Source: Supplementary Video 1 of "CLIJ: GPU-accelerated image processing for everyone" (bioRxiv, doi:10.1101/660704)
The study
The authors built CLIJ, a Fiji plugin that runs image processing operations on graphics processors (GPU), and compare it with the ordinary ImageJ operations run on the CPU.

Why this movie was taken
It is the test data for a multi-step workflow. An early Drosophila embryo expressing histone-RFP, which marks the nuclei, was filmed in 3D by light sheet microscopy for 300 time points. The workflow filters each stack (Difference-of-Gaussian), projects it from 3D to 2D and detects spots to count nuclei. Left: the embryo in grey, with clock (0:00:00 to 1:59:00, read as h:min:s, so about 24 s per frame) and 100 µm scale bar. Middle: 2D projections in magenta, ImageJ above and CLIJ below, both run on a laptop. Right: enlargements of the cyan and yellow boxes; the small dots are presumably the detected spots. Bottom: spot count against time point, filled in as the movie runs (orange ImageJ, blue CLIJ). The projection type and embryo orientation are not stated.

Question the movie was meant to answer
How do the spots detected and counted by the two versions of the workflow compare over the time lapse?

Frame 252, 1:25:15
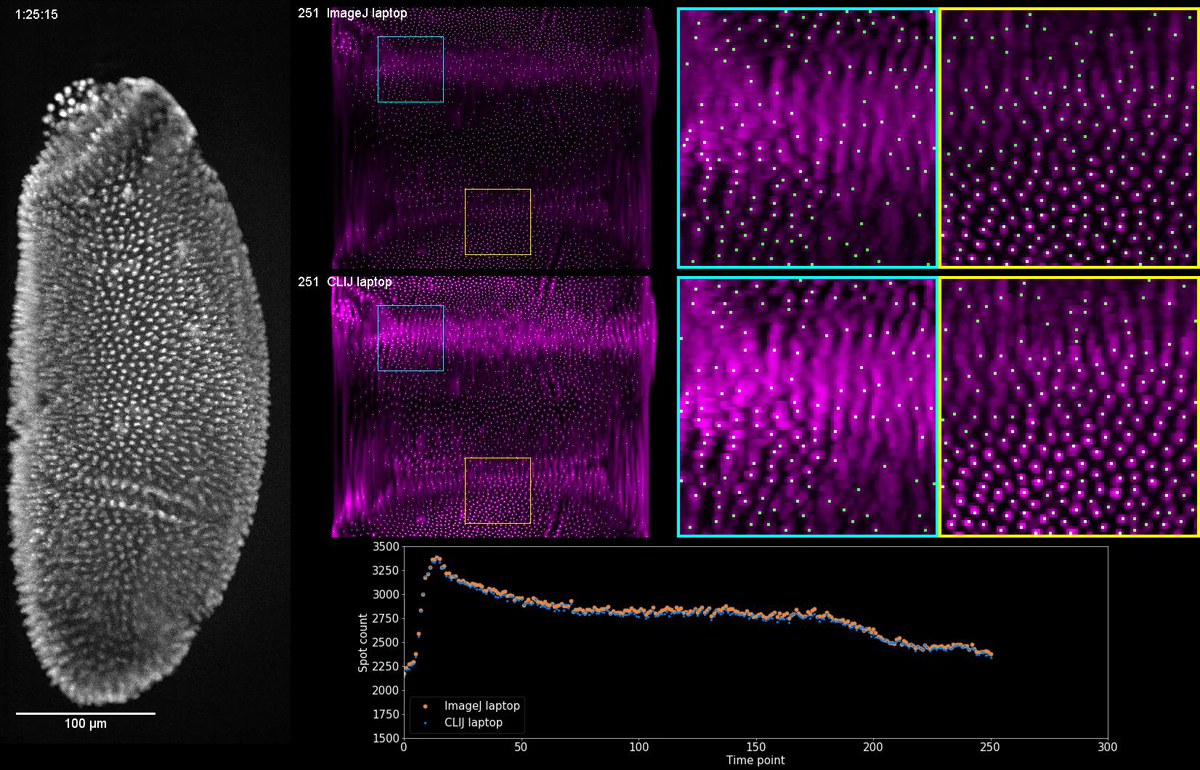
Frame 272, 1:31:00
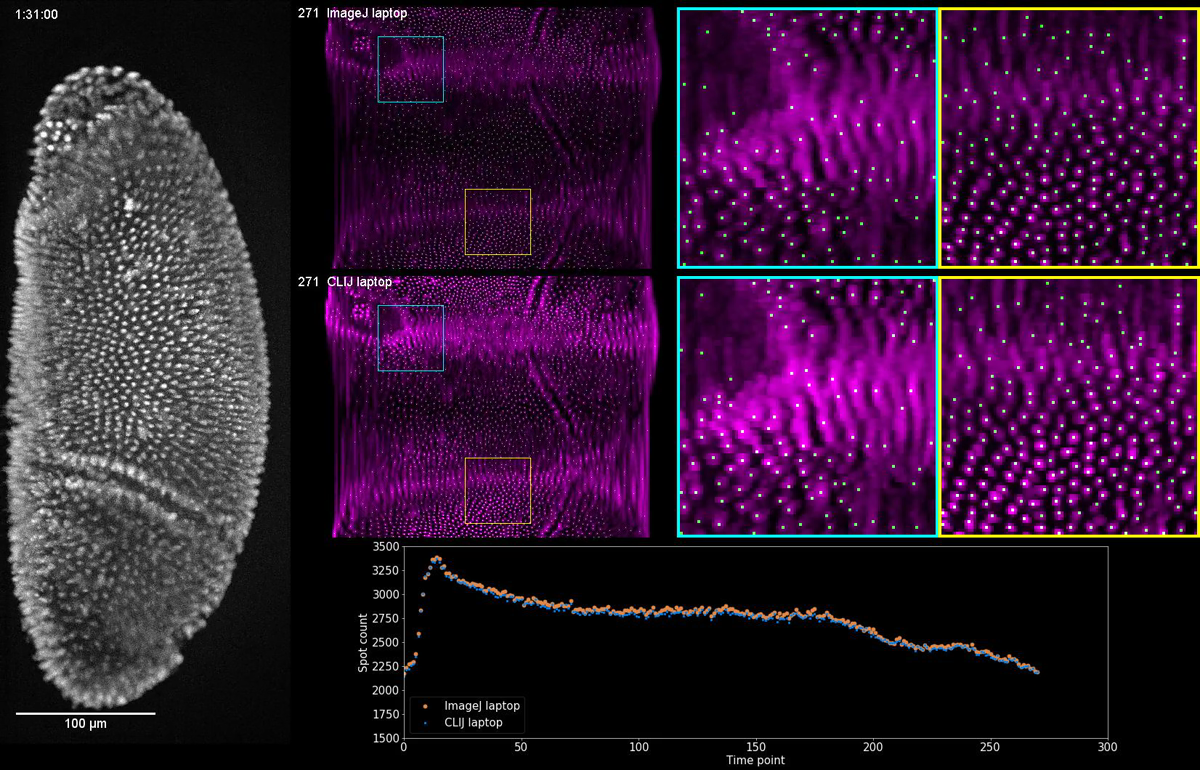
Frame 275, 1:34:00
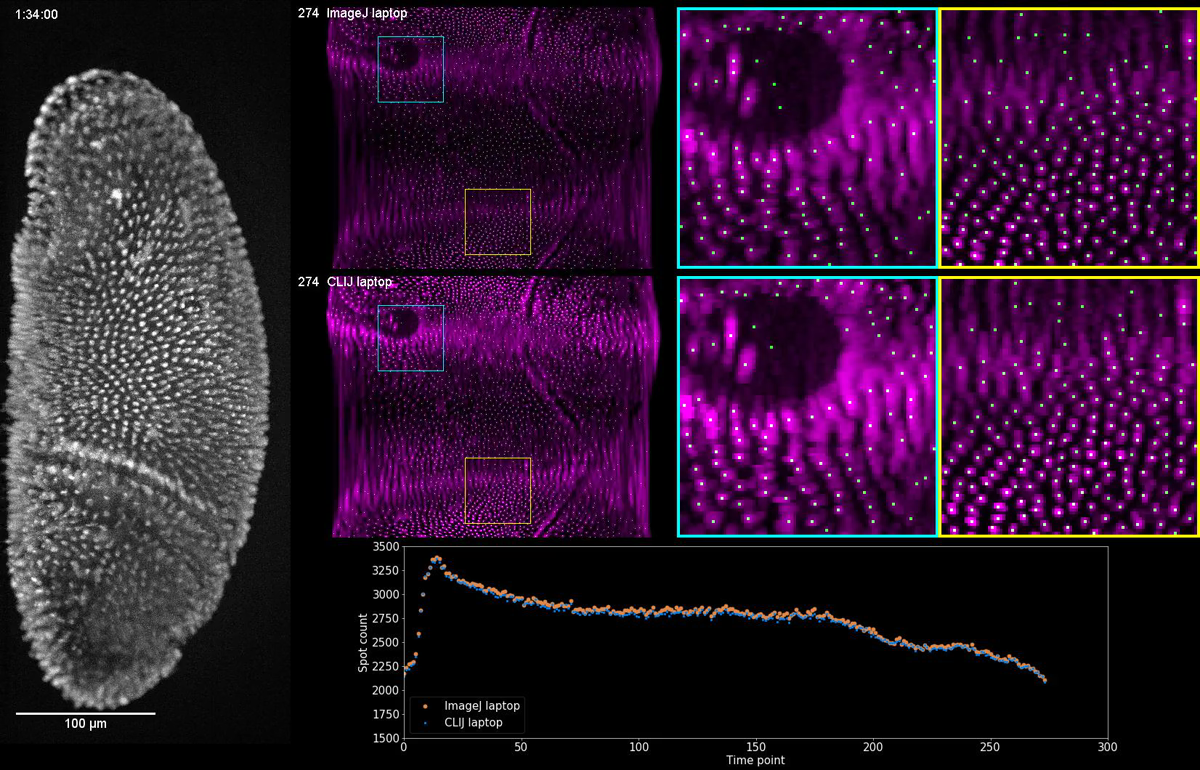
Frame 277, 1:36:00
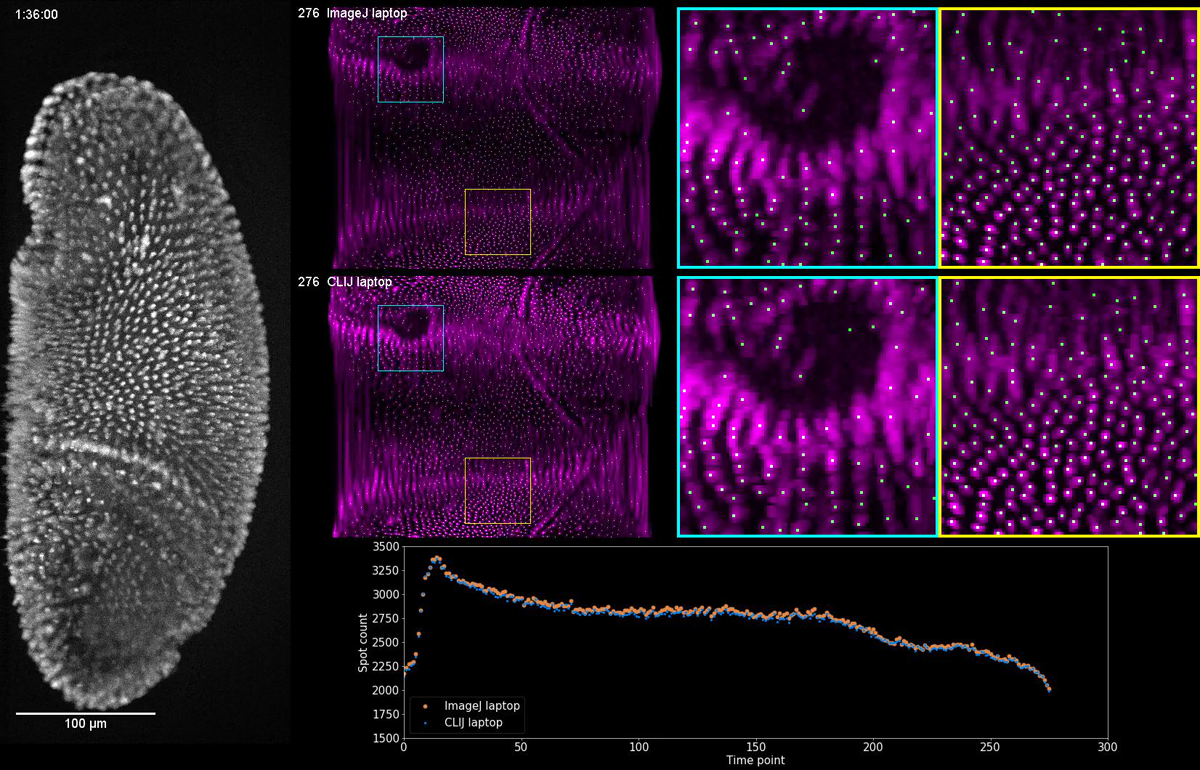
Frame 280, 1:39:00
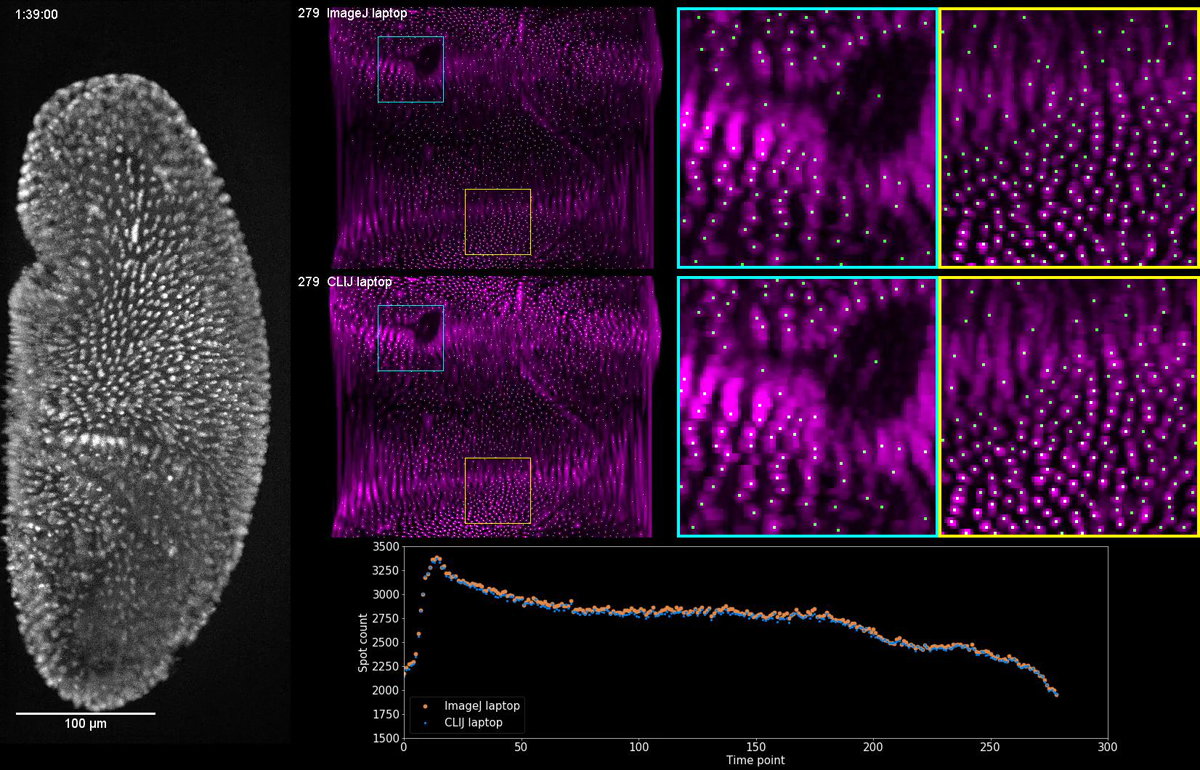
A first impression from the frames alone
Compact bright chromatin clusters appear during gastrulation and persist without dividing. Seen: a diffuse posterior trunk patch sharpens into a compact bright cluster by about 1:24, and a second group brightens mid-trunk from about 1:27. They last 10-20 minutes, are carried and stretched by the tissue, and then dim without separating into daughter plates. Established: damaged nuclei can drop out of the syncytial layer into the yolk. Inference: chromatin dropped earlier may be pushed back toward the surface, or picked up by cells, as the tissue folds. Apoptotic cells or yolk nuclei are alternatives. What happens to dropped nuclei once gastrulation begins is a useful open question here.

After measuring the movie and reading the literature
Hidden DNA patches sharpen during fly gastrulation
In one fly embryo, two hazy DNA patches that slide independently of the surface nuclei sharpen into bright compact clusters during gastrulation, and one of the two can be traced back with fair confidence to a clump left after the last synchronous nuclear division.

What decides this case is depth, and it could not be measured: the movie panel is a background-subtracted maximum projection, there is one embryo, and no membrane, death or yolk nucleus marker.

Before gastrulation a fly embryo is a shell of nuclei over yolk, and nuclei that fail a division can drop inward. The first reader saw compact chromatin clusters during gastrulation and guessed that dropped chromatin had come back up.

The clusters are real. Of three hazy patches followed, two became compact in the window. A, in the posterior trunk, sharpens at frames 240-256 (contrast 35 to 70) while neighbouring nuclei keep their brightness, and lasts about 15 minutes. B, mid-trunk, condenses at frames 276-277 and lasts about 11 minutes. What looks like one long-lived cluster is these two in turn. Neither divided visibly.

They move unlike the surface layer. In gastrulation all three patches lag neighbouring surface nuclei, by 36, 21 and 15 um. Earlier, three of four tracked clumps drifted opposite to the surface; one moved with it. Surface nuclei stay sharp over A and B while they are hazy. A layer beneath is inferred.

Origin is supported for one of three. Bright clumps are absent at frames 1-14, number 11-12 in a test window at frames 17-30, just after mitosis 13, and are gone as sharp objects by frame 60. B's path back to such a clump has a weakest point of 22.8, above all 150 random controls and nine controls of matched contrast (max 20.0). A (10.7) and C (15.4) do not stand out from the matched controls, whose median is 14.4. Other results weigh against a general claim: matched controls also end near clumps (8 of 9), four of eight interior clumps reach no patch above the random 95th percentile, and a summed-score test was not specific. No hazy patches were visible at frames 1-8, a weak point against resident yolk nuclei.

I favour fallout at mitosis 13 for B (0.6) and leave A open between fallout and yolk nuclei. Why the patches sharpen is untested. Return to the surface or uptake by cells is not shown.

The source paper is a software benchmark; all figures of this experiment were opened and none mentions it. PMC13197460 already shows expelled and subcortical nuclei up to cellularization. What may be new is one such object followed into gastrulation.

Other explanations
1. Resident yolk nuclei (vitellophages), never cortical: 0.33 overall, about 0.45 for A. For: large hazy shape, motion unlike the surface, A's weak early link, no marker. Against: B's unbroken path (1 of 3); no haze visible at f1-8 (weak, since deep objects may be hidden).
2. Apoptotic cells or debris taken up by cells: 0.08. For: compact, bright, fades. Against: haze visible more than 30 min earlier. Late condensation of fallen nuclei by cell death is not excluded.
3. Ordinary surface nuclei overlapping in a fold, or a mitotic domain: 0.05. Against: slip of A and B (2 of 2), no daughter plates, no fold seen at B.
4. Internalised mesoderm or midgut cells seen through the ectoderm: 0.07. May add to late brightening; A, B and C are visible before the ventral furrow.
5. Display, saturation or frame artefact: 0.02.

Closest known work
Nearest: PMC13197460 (opened by passages; Histone-RFP Drosophila embryos). Same: nuclei lost singly or as sister pairs after failed mitosis, expelled into the yolk, also at normal temperature; subcortical nuclei (18-45 um) told apart from yolk nuclei (>45 um) in fixed mid-cellularization embryos. Left as possibly new: following such an object (B, n=1) into gastrulation, where it sharpens and slips under the surface nuclei.
PMC9507124 (opened by passages): fallout in cycles 10-14, segregation errors at gastrulation; no later fate of fallen nuclei in the passages read.
PMC5374399 (opened by passages): histone-GFP tracking from syncytium to gastrulation; passages concern surface nuclei and ploidy.
PMC3566930, PMC4958276: opening of the abstract only, genome-instability backgrounds.
Seven searches found no paper on the later fate, but they cover open titles and abstracts only; classical work on yolk nuclei and fallout was not reached.

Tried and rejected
Display rescaling, saturation and repeated frames as causes. Greedy tracking alone: B switched to a neighbouring patch going back, and of 10 clump seeds few stayed above the random 90th percentile of 34 by f235-256 (clearly 1: A at 49; two at about 34). Summed-score path: A-C 30.1-34.0, controls median 29.0, max 36.8, and paths hopped. Weakest-link test kept, but narrowed after contrast-matched controls: C's apparent pass at the 95th percentile does not hold. First surface-flow pass in gastrulation hit its search limit for C, redone. One cluster lasting f248-287 rejected: there are two.

